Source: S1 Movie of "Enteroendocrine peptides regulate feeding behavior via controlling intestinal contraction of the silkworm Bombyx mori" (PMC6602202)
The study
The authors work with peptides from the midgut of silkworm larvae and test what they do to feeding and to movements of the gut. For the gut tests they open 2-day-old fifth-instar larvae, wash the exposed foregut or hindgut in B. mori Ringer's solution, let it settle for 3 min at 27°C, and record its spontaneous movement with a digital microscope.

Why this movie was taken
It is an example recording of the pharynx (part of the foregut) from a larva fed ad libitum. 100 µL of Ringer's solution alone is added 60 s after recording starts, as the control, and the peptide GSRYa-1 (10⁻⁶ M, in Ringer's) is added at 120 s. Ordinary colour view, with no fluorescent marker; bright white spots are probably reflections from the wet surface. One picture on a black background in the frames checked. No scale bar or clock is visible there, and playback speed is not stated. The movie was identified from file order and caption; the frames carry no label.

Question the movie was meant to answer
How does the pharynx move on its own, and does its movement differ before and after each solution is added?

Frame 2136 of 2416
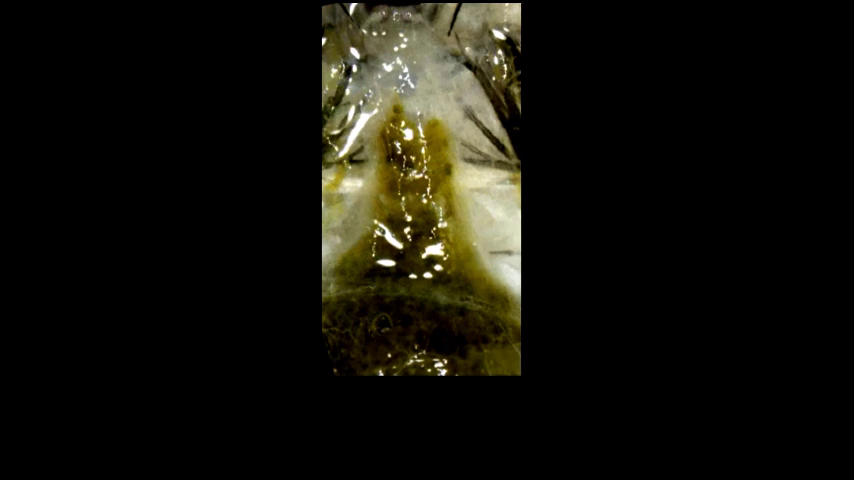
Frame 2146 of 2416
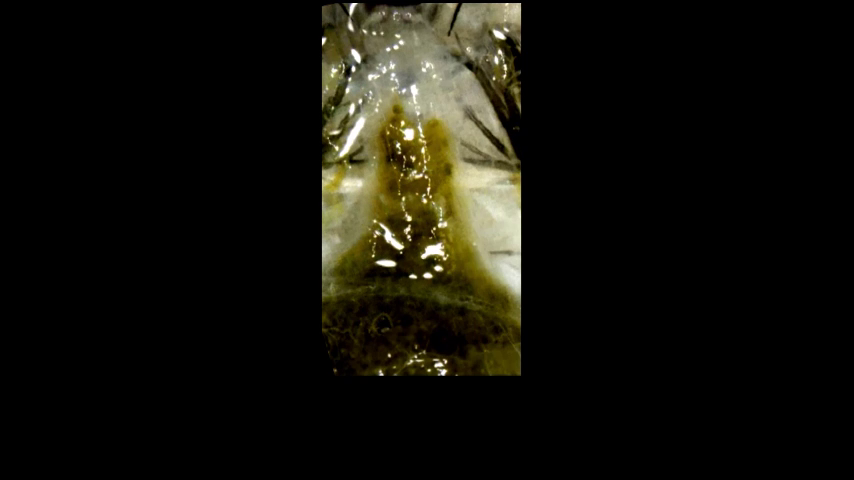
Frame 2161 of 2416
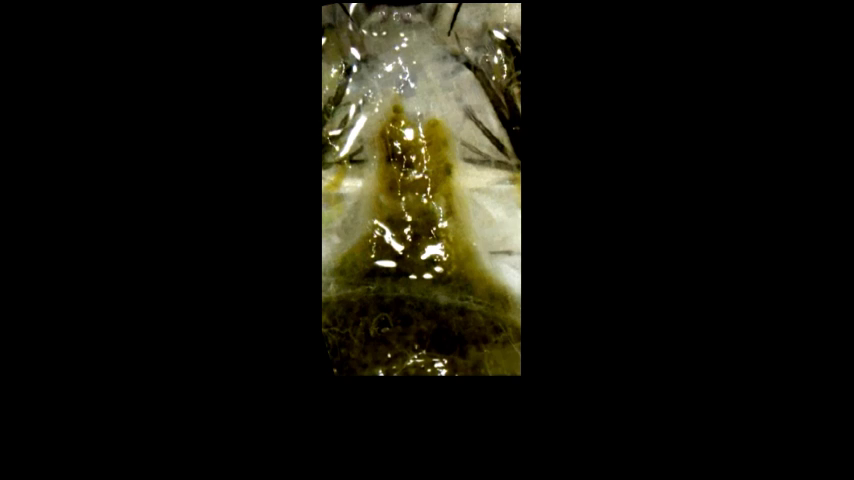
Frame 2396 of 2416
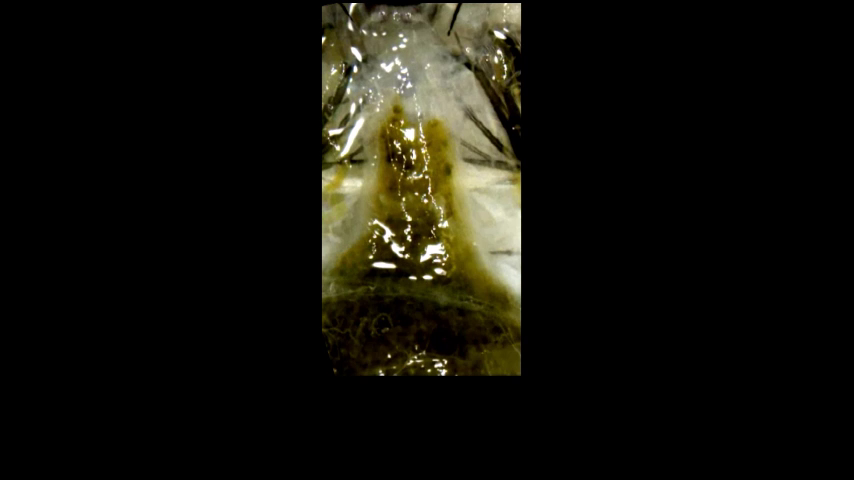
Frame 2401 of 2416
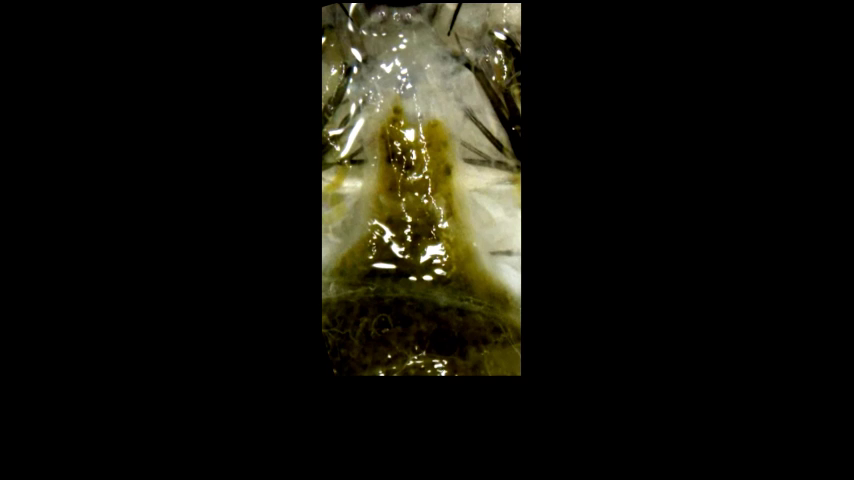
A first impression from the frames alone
The pharynx stalls in a partly opened shape, not in either of its two usual holding shapes. Seen: the arrested wall (2195 to 2401) keeps midline folds but also carries a separate glint on the far flank. That glint is absent or faint in full folds (412, 618, 1303, 2161) and present when opening starts (2061, 836, 1715). The front of the furrow ridge stays unlit, unlike the open form (2146). The arrest shape therefore resembles an early opening intermediate, at least in its glints. Inference: if folding were the passive rest, silenced muscle should settle into the full fold. A lasting intermediate suggests that this is the true passive posture and that antagonist dilators and compressors have both lost drive. Alternatively, weak steady dilator tension remains. This revises the simple view that opening is active and folding is rest. The film was reset by the flood, so glint matching is imperfect.

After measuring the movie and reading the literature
Peptide-stilled silkworm throat glints still flicker in rhythm
In one silkworm larva, the pharynx did not freeze after a gut peptide was added: surface reflections went on making at least five small, fading swings between a nearly folded and a slightly open look, which the paper's own trace already shows without comment.

What cannot be shown comes first. This is one larva and about 11 s after the peptide. The residual rhythm described below appears in surface reflections only; tissue without glints does not show it, and formal periodicity tests on the glint signals reach p=0.058-0.12. That test also misses 0.05 for 5 of 11 windows of obvious full beats, so it is a weak judge. Wall markers, nerve or muscle recordings, and a denervated or relaxed control, which the posture claim needs, do not exist here.

The larval pharynx normally flips between a folded and an open shape. A far-flank glint marks open (about 7) and nearly vanishes in the fold (0.15). The first reader said that after the peptide the pharynx stalls in between, and took this as the posture of muscle without drive.

The intermediate look is real. From frame 2171 the far-flank glint has a median of 1.06 (47 frames), above the post-flood fold (0.02, 9 frames) and below open (5.4, 2 frames), with the ridge unlit. It appears between 2166 and 2171, with nothing like it after Ringer.

The stall is not supported. The glint rises six times, at intervals of 40-55 frames, and in the troughs almost goes. Swings fall from about a quarter to about a tenth of the one full beat after the flood. A midline spot and the far-flank spot alternate, as in full beats but less tightly (-0.68 against -0.92). The reader's stills fell on crests and a trough, hiding this.

The better account is that beats shrink strongly and a weak rhythm remains, a little towards open. Whether that bias is muscle tone, elastic balance or liquid film is unresolved. I do not claim that timing is spared: the rhythm is about a third slower than just before the peptide (45 against 33.9 frames), though similar to that before and just after Ringer (46.0, 43.6).

The source paper already plots both features. Fig 5C settles at an intermediate level with a ripple fading over the minute, and the Methods count extremely small amplitudes as no contraction. The text and Figs 6 and 7 do not discuss it. Figure and movie dose labels disagree.

Graded loss of gut contraction under peptides is known in Rhodnius, and nerve rhythm outlasting muscle output in Drosophila larvae. Little is left as new: only that the plateau should not be read as a silent resting posture.

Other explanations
1. True passive posture, dilators and compressors both silent (first reader). For: the mean glint pattern is off the fold; tissue shows no rhythm. Against: rhythmic antiphase glints, with Fig 5C rippling too; amplitude is still falling when the clip ends. About 10% for this clip; the later resting posture is unknown.
2. Weak steady dilator tension, added to the residual rhythm. For: troughs still lie about 0.11-0.22 of the way from fold to open. Against: no muscle recording, weak image correlations (0.20-0.33), and a changed liquid film could give part of it. About 30% as an added component.
3. Film or flood artefact as the whole cause of the offset. For: the second flood reset the glints and residuals to the pre-peptide image model are 2-3 times higher. Against: abrupt onset at 2166-2171 and no such offset after Ringer (n=1 flood). About 15%.
4. Oscillation of the liquid surface, or motion passed on from elsewhere, without pharynx wall beating. For: it is seen only in glints. Against: midgut, hindmost, mouth, bristle and lower foregut regions show no matching roughly 41-frame first component. About 10-15%.

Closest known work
Nearest: PMC6602202 (opened; source paper). Same preparation; Fig 5C plots the intermediate plateau and the ripple. Left as new: only the comment that the plateau is not a silent posture.
PMC3390896 (opened, passages): myoinhibiting peptides lower amplitude and frequency of Rhodnius hindgut contractions; one of two stops them fully at 1 µM. Same graded loss; different insect, organ, peptide.
PMC3429060 (opened, passages): locust frontal ganglion is a rhythm generator with nerves to pharynx dilators; octopamine abolishes its isolated rhythm. No posture, no RYamide.
PMC4529123 (opened, passages): Drosophila larva; blocking synaptic output lowers dilator muscle potentials but not the nerve rhythm. Different animal and manipulation.
PMC12928595 and PMC7041311 (RYamide): search openings only. Helicoverpa and Lacanobia foregut papers cited by the source were not opened.

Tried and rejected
Tile tracking of non-glint tissue (156 tiles): full beats clear, arrest fractions conflict (-0.58 to 0.88), so no wall position is claimed. Difference-image projection: crests 0.22-0.33, troughs 0.11-0.22, correlations 0.20-0.48, against 0.36-0.80 for 24 ordinary opening transits; too weak to call arrest an opening stage. A third holding shape in controls: intermediate frames are 15% of the time, runs at most 4 kept frames. Residual rhythm in glint-free tissue: not found. A 40-frame component in the right lateral region (p=0.0105, uncorrected) vanished once bright pixels were removed. 'Timing unchanged': withdrawn, see novel case. Repeated frames occur and the last three kept frames are black; the black frames lie outside the windows used.

